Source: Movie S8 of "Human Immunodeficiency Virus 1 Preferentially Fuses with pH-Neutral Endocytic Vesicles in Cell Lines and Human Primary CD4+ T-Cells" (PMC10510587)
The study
The authors tag HIV-1 pseudoviruses with three fluorescent markers and follow single particles on living cells, to find where viruses fuse: at the plasma membrane, or in neutral or acidic endosomes.

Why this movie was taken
It follows a single particle carrying the HXB2 envelope protein (HXB2pp) on activated primary human CD4+ T-cells. Red is iCherry (from Gag-iCherry), a viral content marker released into the cytoplasm on fusion. Green is EcpH-ICAM1, a pH sensor on the virus surface, quenched at low pH. Blue is DiD, a viral membrane dye, expected to dilute away in the plasma membrane but stay punctate in an endosome. Overlap of all three looks white. Single merged panel; an arrow marks a particle. Viruses were bound in the cold, then warmed to 37 °C. Frames are maximum projections of confocal stacks (8–12 planes), taken every 18–35 s. Clock in minutes, starting at 0; scale bar 2 µm.

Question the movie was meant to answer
Does any of the particle's three signals change over time, which, and when?

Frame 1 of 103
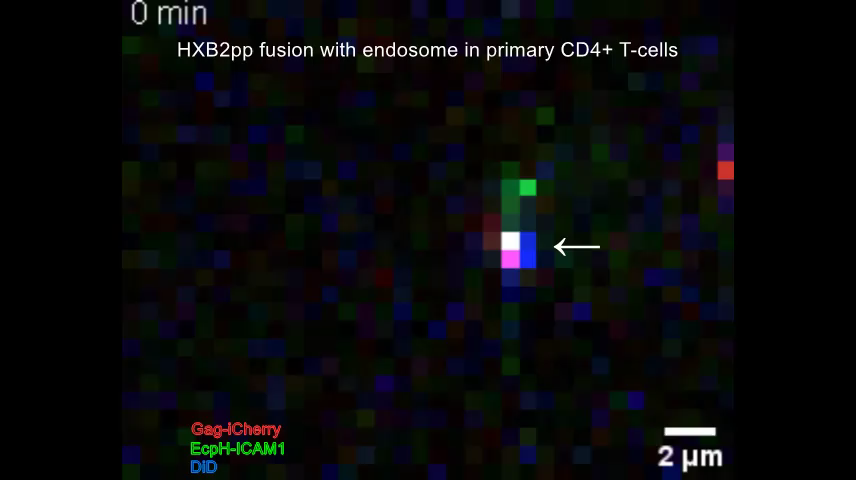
A single HXB2 pseudovirus sits at the start of entry into an activated CD4+ T-cell, apparently with its contents and envelope still together. The cell carries no marker, but a faint glow about 6 µm across lies beside the particle and is probably its body, so the virus seems to be at the cell's edge. The frame cannot show whether it is on the surface or just inside. From other work, HXB2 Env binds CD4 and then CXCR4, and gp41 refolds to merge the viral and cell membranes without needing low pH. The T-cell can also endocytose the virus first, so fusion could happen at either site.

The three markers separate these routes. A fusion pore would release iCherry into the cytoplasm. DiD would spread and fade in the large plasma membrane but stay concentrated in a small endosome. EcpH-ICAM1 would dim if the virus surface met acid; in the study's companion recordings of plasma-membrane fusion it stays as a compact spot, so its persistence alone does not locate fusion.

At 0 min, iCherry, EcpH-ICAM1 and DiD coincide at the arrowed particle, as expected before content release, with EcpH not fully quenched. Their slight offsets probably reflect coarse sampling or movement between channels. EcpH-ICAM1 also extends a couple of micrometres away without the other markers, perhaps on separate membrane material. The on-screen title names endosomal fusion, but this frame shows none yet.

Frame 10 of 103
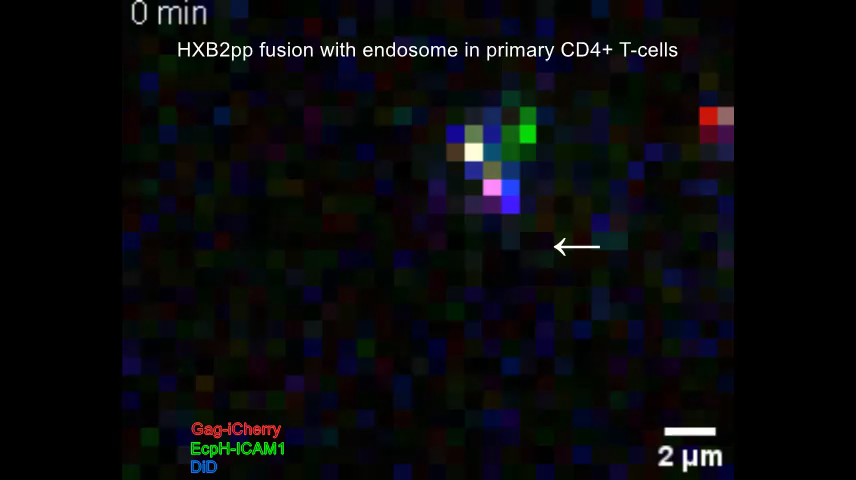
The virus stays loaded while its surroundings move. iCherry, EcpH-ICAM1 and DiD all remain concentrated in the cluster, so there is no sign yet of content release, strong acidification or dye dilution.

The cluster shifts by about 2 µm within the same clock minute, but a neighbouring particle and the separate EcpH-ICAM1 material shift by a similar amount in much the same direction. This looks like movement of the cell or the field, rather than motor-driven transport of one endosome, and cannot by itself show uptake.

The cluster also opens out: a spot with all three markers now lies over a micrometre from an iCherry- and DiD-rich spot with less EcpH-ICAM1. The earlier single-particle reading is therefore uncertain, because two neighbouring viruses may have been overlapping, although movement between channels could also split the signals. The weaker EcpH-ICAM1 could reflect low pH or poor labelling, and it was already low beside the brightest spot at the start.

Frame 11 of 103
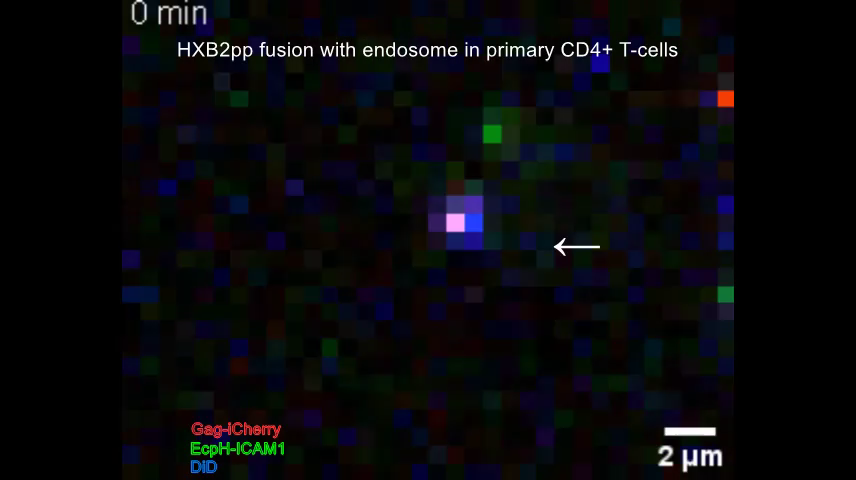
The virus still holds its contents, but the cluster has become simpler. One compact spot remains, with strong iCherry, strong DiD and some EcpH-ICAM1 in its brightest part, probably the iCherry- and DiD-rich spot seen before. The neighbouring spot with all three markers is no longer separate. It may have moved onto this particle or left the imaged volume, or the earlier split may have come from movement between channels. Fusion is a poorer explanation: after plasma-membrane fusion in the companion recordings an EcpH-ICAM1 spot remains, and fusion with an endosome should leave DiD behind too.

The remaining virus has shifted about 2 µm, and the separate EcpH-ICAM1 spot moved less. The particle at the field edge went roughly the opposite way, so field drift alone does not explain this step; cell movement or transport could contribute. The separate EcpH-ICAM1 spot is dimmer, but without the other markers it cannot report the virus's pH. The remaining spot shows no clear EcpH-ICAM1 loss, so there is no sign of acidification.

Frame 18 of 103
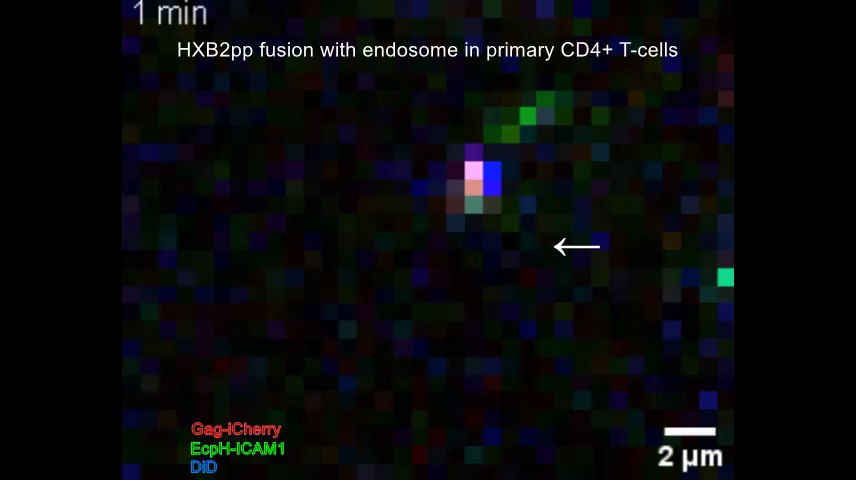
The virus keeps its contents, and its envelope still reports no strong acid. iCherry, EcpH-ICAM1 and DiD remain bright together at 1 min, so there is no sign of a fusion pore or dye dilution. EcpH-ICAM1 is, if anything, clearer along the particle's trailing side.

The particle has moved about 2 µm in one recorded step. The separate EcpH-ICAM1 material moved about 1.5 µm in a similar direction, so cell or field movement probably explains much of this; directed transport is not needed. The virus's signals now form a spot elongated along its path, either because two viruses still sit close together or because it moved during the stack. The first option would fit the missing neighbour having joined this spot rather than fused.

DiD sits on the same side of iCherry as before, which favours a fixed channel offset over movement. The separate EcpH-ICAM1 material is now a streak about 2 µm long, perhaps stretched membrane or several spots, and cannot be assigned to this virus.

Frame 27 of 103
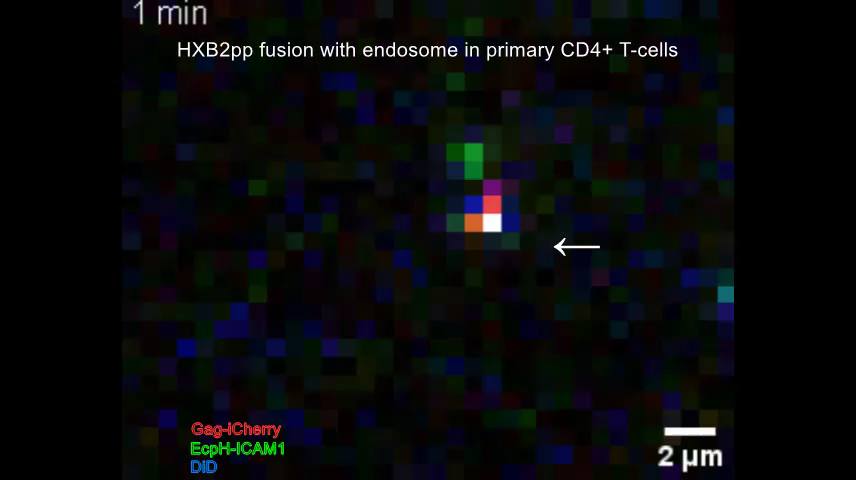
The virus still holds its contents, and its surface still reports near-neutral surroundings. In the brightest part of the spot, iCherry, EcpH-ICAM1 and DiD are all strong. EcpH-ICAM1 there is at least as bright as before, though one coarse pixel cannot establish a rise. With no loss of any marker, the virus could be waiting on the cell surface or sitting in an endosome that has not acidified.

The virus moved about 1.5 µm in a single recorded step. The particle at the field edge shifted less but partly the same way, so shared cell or field movement probably contributes. The separate EcpH-ICAM1 material moved farther, in another direction, and went from a streak to a compact spot. This fits a separate mobile object better than a membrane tether to the virus.

DiD now flanks iCherry on both sides, so the earlier case for a fixed channel offset is weakened; movement between channels or two close particles remain possible.

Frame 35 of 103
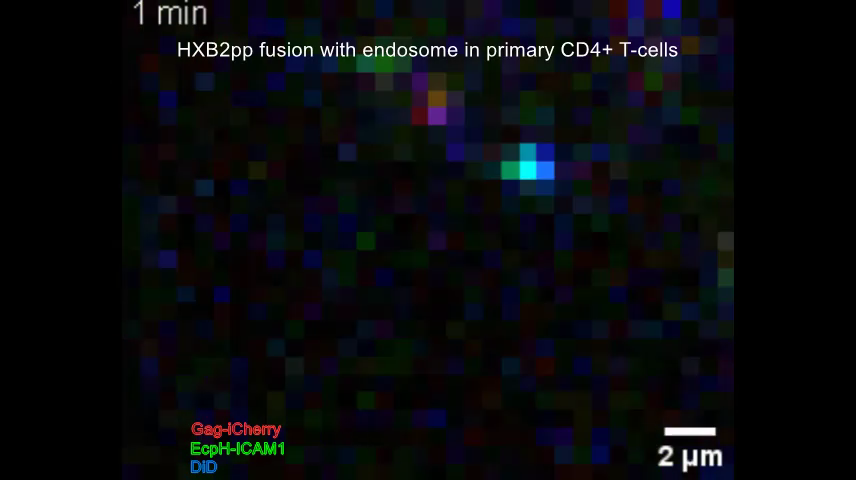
The virus may have just released its contents: a compact spot with strong EcpH-ICAM1 and DiD now shows no iCherry above background, the first such pattern near the tracked particle. If this is the same virus, iCherry escaped within one recorded step of about 23 s, while the two membrane markers stayed together and undimmed. That fits fusion with a small endosome of near-neutral pH better than fusion with the plasma membrane, where DiD should spread and fade. Rupture would look the same: HXB2 particles carrying EcpH-ICAM1 can lose their content marker at the cell surface without fusing, even with a fusion inhibitor present (PMC4749635).

Identity is the other weak point, because the arrow is gone. The compact spot lies about 2.5 µm from the particle's last position. A dimmer spot over 4 µm from it still holds about half the earlier iCherry, with some DiD and little EcpH-ICAM1. It could be the second virus suspected earlier, now separated. However, faint EcpH-ICAM1-only material lies about 3 µm from this dim spot, much like the earlier pairing, and both would have shifted about 5 µm in roughly the same direction. It could therefore be the original particle, with an iCherry-poor one arriving nearby. A larger faint glow, probably a cell body, has also come into view beside both spots, so cells moved during this step.

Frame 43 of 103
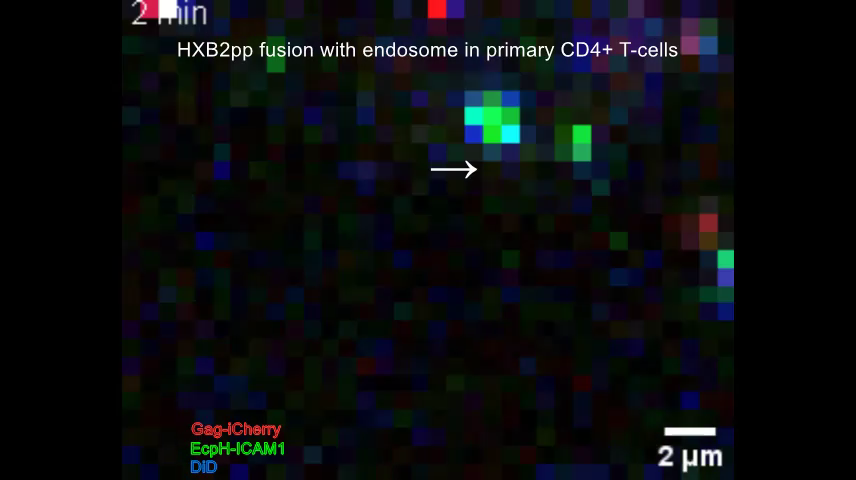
The virus-derived membrane stays concentrated without its iCherry, as expected if the content escaped through a fusion pore, or through a rupture of a virus still intact in outline. The authors' arrow came back while the spot was still where it first lacked iCherry, pointing straight at it, so they follow this spot as the fused particle; that supports its identity but is not independent proof. At the next recorded time point, 2 min, the spot still lacks clear iCherry, while a strong iCherry spot at the field edge shows that the marker remains detectable.

EcpH-ICAM1 now fills a larger area and its total roughly doubles, while DiD hardly changes and mostly flanks it. The persistent compact DiD argues against dilution into the plasma membrane, and the bright EcpH-ICAM1 argues against strong acidification, so a near-neutral endosome fits best. The EcpH-ICAM1 gain could come from focus, nearby EcpH-ICAM1-bearing membrane or a small pH rise; since DiD did not rise with it, focus alone is less likely. It need not be linked to fusion.

The spot moved about 2.5 µm. The dim iCherry-containing particle has left its previous place and may be the iCherry-bearing one now at the field edge, so a switch between neighbouring particles remains possible.

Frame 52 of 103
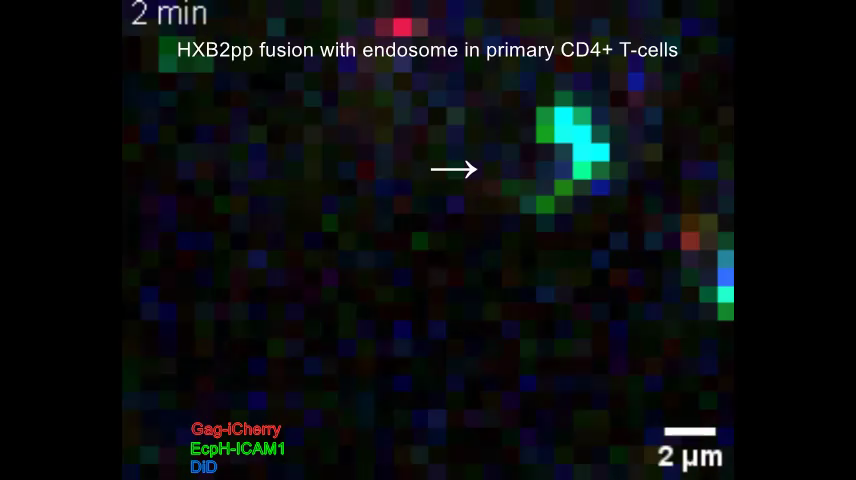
The virus-derived membrane stays concentrated without its iCherry, as expected if the contents have escaped but DiD is trapped in an endosome. EcpH-ICAM1 and DiD now overlap strongly along a bent structure about 3 µm long. DiD shows no loss, which argues further against dilution into the plasma membrane, and bright EcpH-ICAM1 still argues against strong acidification.

The structure lies about 3.5 µm away, where the separate EcpH-ICAM1 spot had been, and that spot is no longer distinct. The two may have come together, which would help explain why total EcpH-ICAM1 rose again, with the dim tail as part of the other material, but contact or membrane fusion cannot be resolved. The elongation could also be a tubular endosome or movement during the stack. iCherry-bearing objects at the field edges shifted the opposite way, so whole-field drift cannot explain this step; endosome transport or cell movement could. A faint, broad glow, probably cell bodies, now fills the region around the structure.

The arrow stays where the iCherry-free spot first appeared, so it marks that moment rather than following the particle.

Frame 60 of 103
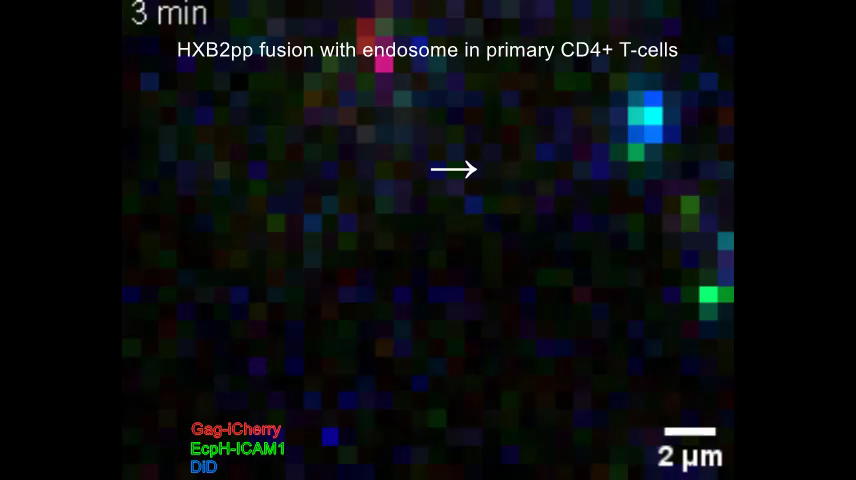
The virus-derived membrane persists without iCherry at 3 min, so the loss has now lasted across several recorded time points. The iCherry still bright in another particle argues against general failure to detect it. That particle also carries DiD and little EcpH-ICAM1, like the dim one seen when the loss appeared, so it may be the same one. DiD remains concentrated, still favouring an endosome over dilution into the plasma membrane.

EcpH-ICAM1 has fallen by about half while DiD hardly changed: the bent structure has contracted to a spot about 2 µm long, and only part of it still has strong EcpH-ICAM1. The simplest reading is that separate EcpH-ICAM1 material moved away, because the remaining signal is still above its level when iCherry was first missing. A start of endosome acidification is possible, but in other work EcpH on HXB2 particles is quenched nearly fully at about pH 6.3, over about a minute (PMC4749635), and that is not seen here.

The spot moved nearly 3 µm, while the iCherry-bearing particle near the upper edge moved about 1.5 µm the opposite way. Endosome transport or cell movement could therefore contribute, beyond simple field drift.

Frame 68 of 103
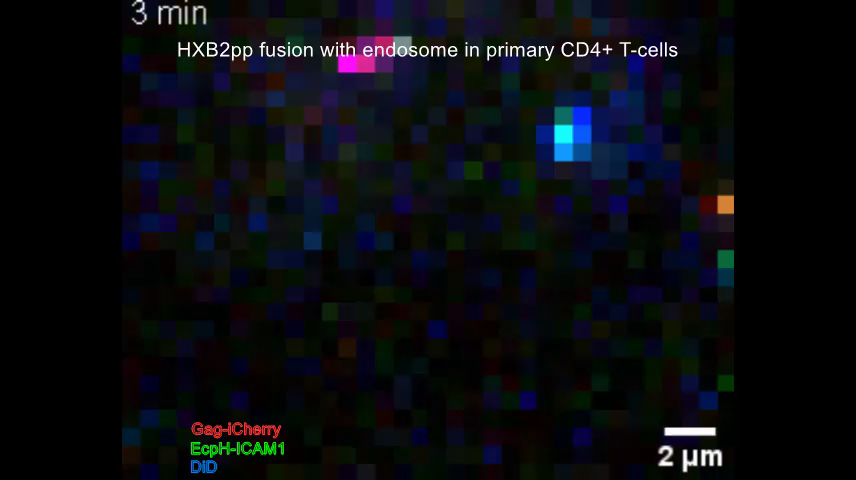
The virus-derived membrane stays together in a compact compartment without clear iCherry, so the apparent content loss has lasted through another recorded time point. DiD remains concentrated, still favouring a small endosome over dilution into the plasma membrane. iCherry is strong in the particle near the upper edge and in one newly visible at the field margin, so it remains detectable.

EcpH-ICAM1 now occupies a smaller part of the spot, and its dim tail is gone, yet the brightest point still holds strong EcpH-ICAM1 with DiD. Its total is back near the level seen when iCherry was first missing, so the rise in between was temporary. Falling pH should dim the whole virus-derived membrane rather than remove its tail, so the tail was more likely separate material that moved away or movement during the stack. Mild acidification is possible, but strong quenching is not evident.

The compartment moved nearly 3 µm, reversing much of its previous step, and lies near the margin of the faint cell glow. The upper iCherry-bearing particle moved about 1 µm in a similar direction, so shared cell or field movement probably contributes, and endosome transport could supply the rest.

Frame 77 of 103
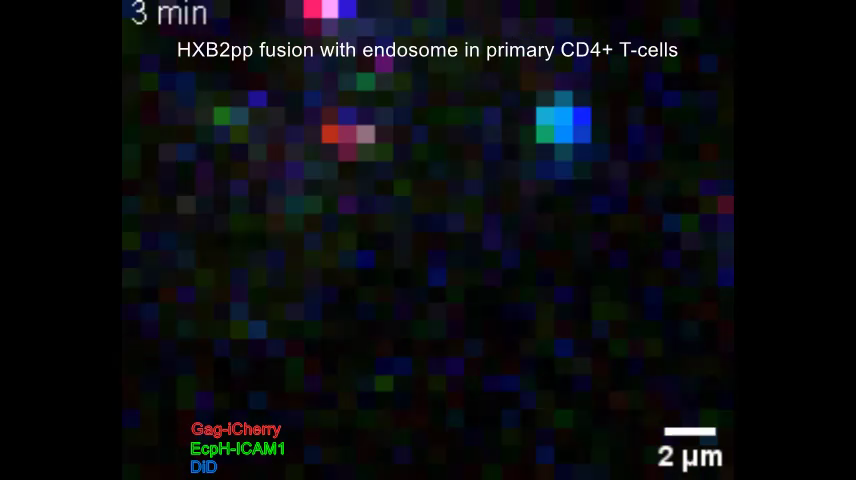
The virus-derived membrane remains in a compact compartment, still without clear iCherry, so the loss holds for another recorded time point. DiD is about as strong as before, which continues to favour an endosome over dilution into the plasma membrane.

EcpH-ICAM1 no longer reaches its earlier peak and is spread along one side of the spot, with DiD dominating the other, but its total has not fallen. Redistribution, focus or movement between channels therefore explains the lower peak better than acidification. The pH sensor is clearly not fully quenched.

The compartment moved only about 0.5 µm, its smallest step in several, and stays at the margin of the faint cell glow, which suggests it sits at the edge of the cell. Two iCherry-bearing particles now lie where there was one: one at the upper field edge and a dimmer one about 8 µm from the compartment, with some of both membrane markers. Each is nearly 3 µm from the earlier particle, so either could be it and the other a virus entering the imaged volume. The dimmer one is unlikely to be the released content, which should spread through the cytoplasm rather than form a spot.

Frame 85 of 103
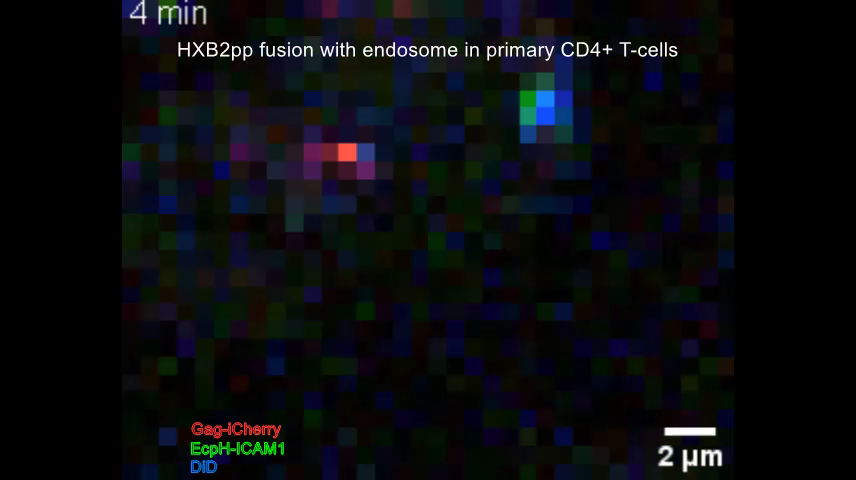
The virus-derived membrane still sits in a compact compartment without clear iCherry at 4 min, so the apparent content loss persists. A neighbouring particle about 8 µm away has a brighter iCherry peak than before, so iCherry detection has not failed. Its total iCherry is no higher, so the brighter peak probably reflects focus or position within the stack, not regained content.

DiD covers a smaller area but stays bright at its centre, so the endosome reading holds. EcpH-ICAM1 is clear along one side, and its total is close to that of the last time point and to that at the time iCherry was first missing. The compartment has therefore shown no net acidification in the two minutes or so since then.

DiD lies on the same side of this compartment as at the last time point, and similarly beside iCherry in the neighbouring particle, which revives a fixed channel offset over real membrane segregation. The compartment moved about 1 µm and still lies at the margin of the faint cell glow. The neighbour moved slightly less and roughly the opposite way, so simple field drift cannot explain both; endosome transport or cell movement could.

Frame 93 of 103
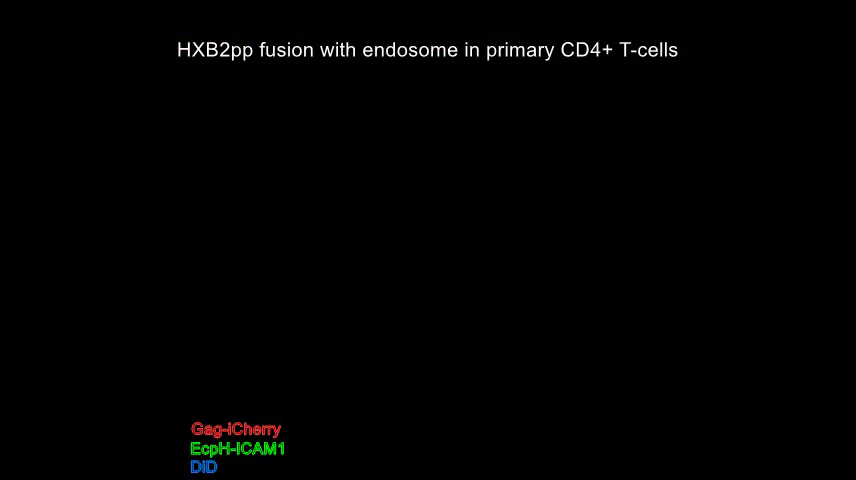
The virus-derived membrane gives no further information here, because the recording has ended: the clock and scale bar vanish along with every particle, so the loss of EcpH-ICAM1 and DiD is not quenching or dilution. At the last recorded time point, 4 min, both markers were still together in a compact compartment without clear iCherry, and nothing changed before the image stopped.

Across the movie, then, iCherry is the only signal clearly lost, in a single step between two readings that both show 1 min. DiD stayed concentrated. EcpH-ICAM1 rose for a few time points, then returned to its level at the loss. This best fits a fusion pore opening in an endosome that was not strongly acidic, with the viral membrane retained there for at least 2 min. Later acidification remains untested. Two weaknesses remain: a virus that ruptured without fusing would give the same pattern, and the particle jumped between time points near others, including one that kept iCherry and DiD, so a switch to an iCherry-poor particle cannot be excluded.

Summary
HXB2 Env binds CD4 and CXCR4, and gp41 then refolds to merge the viral membrane with a cell membrane, without needing low pH (known from other work). The merger opens a pore that frees the virus's contents. DiD should then thin out in the plasma membrane but stay concentrated in an endosome.

From 0 to 1 min the arrowed particle kept iCherry, EcpH-ICAM1 and DiD while shifting about 2 µm between time points, beside a faint glow that is probably the T-cell. Between frames 34 and 35, two readings about 23 s apart and both marked 1 min, iCherry disappeared from what may be the same particle. DiD and EcpH-ICAM1 stayed together in a spot that persisted to the last reading, 4 min. EcpH-ICAM1 rose two- to threefold around 2 min, then returned to its level at the loss, so there was no net quenching. The simplest reading is a pore opening in a weakly acidic or near-neutral endosome, which then held the viral membrane for at least 2 min. Uptake was not seen: the cell shows only as a faint glow, and the spot lies at its margin from about 3 min. The final blank frames are the end of the recording.

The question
Yes, one signal clearly changes: iCherry is lost. It is present in frames 1 to 34, and not above background from frame 35 through 85. Other particles still show iCherry, so detection had not failed. DiD does not fall. EcpH-ICAM1 is strongest in frames 43 and 52 and is back to its frame 35 level by frame 68; separate EcpH-ICAM1 material joining and leaving the spot explains this best.

The movie answers partly. The timing is clear, and the pattern supports endosomal fusion without strong acidification. In the companion recordings of plasma-membrane fusion, DiD fades with or near the iCherry loss and EcpH-ICAM1 stays as a spot, so retained DiD is the useful evidence here. Two doubts remain. HXB2 particles carrying EcpH-ICAM1 can lose content by rupture at the cell surface, even with a fusion inhibitor (PMC4749635), and would look the same. Identity is also uncertain: when the iCherry-free spot appears, a dimmer iCherry- and DiD-bearing spot, with EcpH-ICAM1-only material nearby much as before, lies over 4 µm away. The arrows mark the start and the loss and do not follow the particle.

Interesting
1. The iCherry loss looks complete within one time step. That matches work with Gag-based content markers, where most mature particles release everything at once and partial release reflects incomplete maturation, not trapping in the capsid (PMC3739801). It cannot separate fusion from rupture or a switch of particle. Faster imaging with a capsid marker, unmerged intensity traces and a fusion inhibitor would test this.

2. EcpH-ICAM1 roughly doubles after the loss (frame 43 versus 35) while DiD hardly changes, and falls back about a minute later. The compartment's pH could have risen slightly, or separate EcpH-ICAM1-bearing membrane could have joined and left; such material is nearby from the start. The change is clear, its cause is not. A pH-insensitive tag on the same protein would separate these.

3. The iCherry-free compartment keeps moving, by about 3 µm between some time points, and not always with its neighbours. From about 3 min it stays near the margin of the cell glow as that margin shifts, so movement of the T-cell probably carries it at least in part. Confidence in motor-driven transport is low. A cell-membrane label, Rab5 or Rab7 markers and nocodazole would test it.

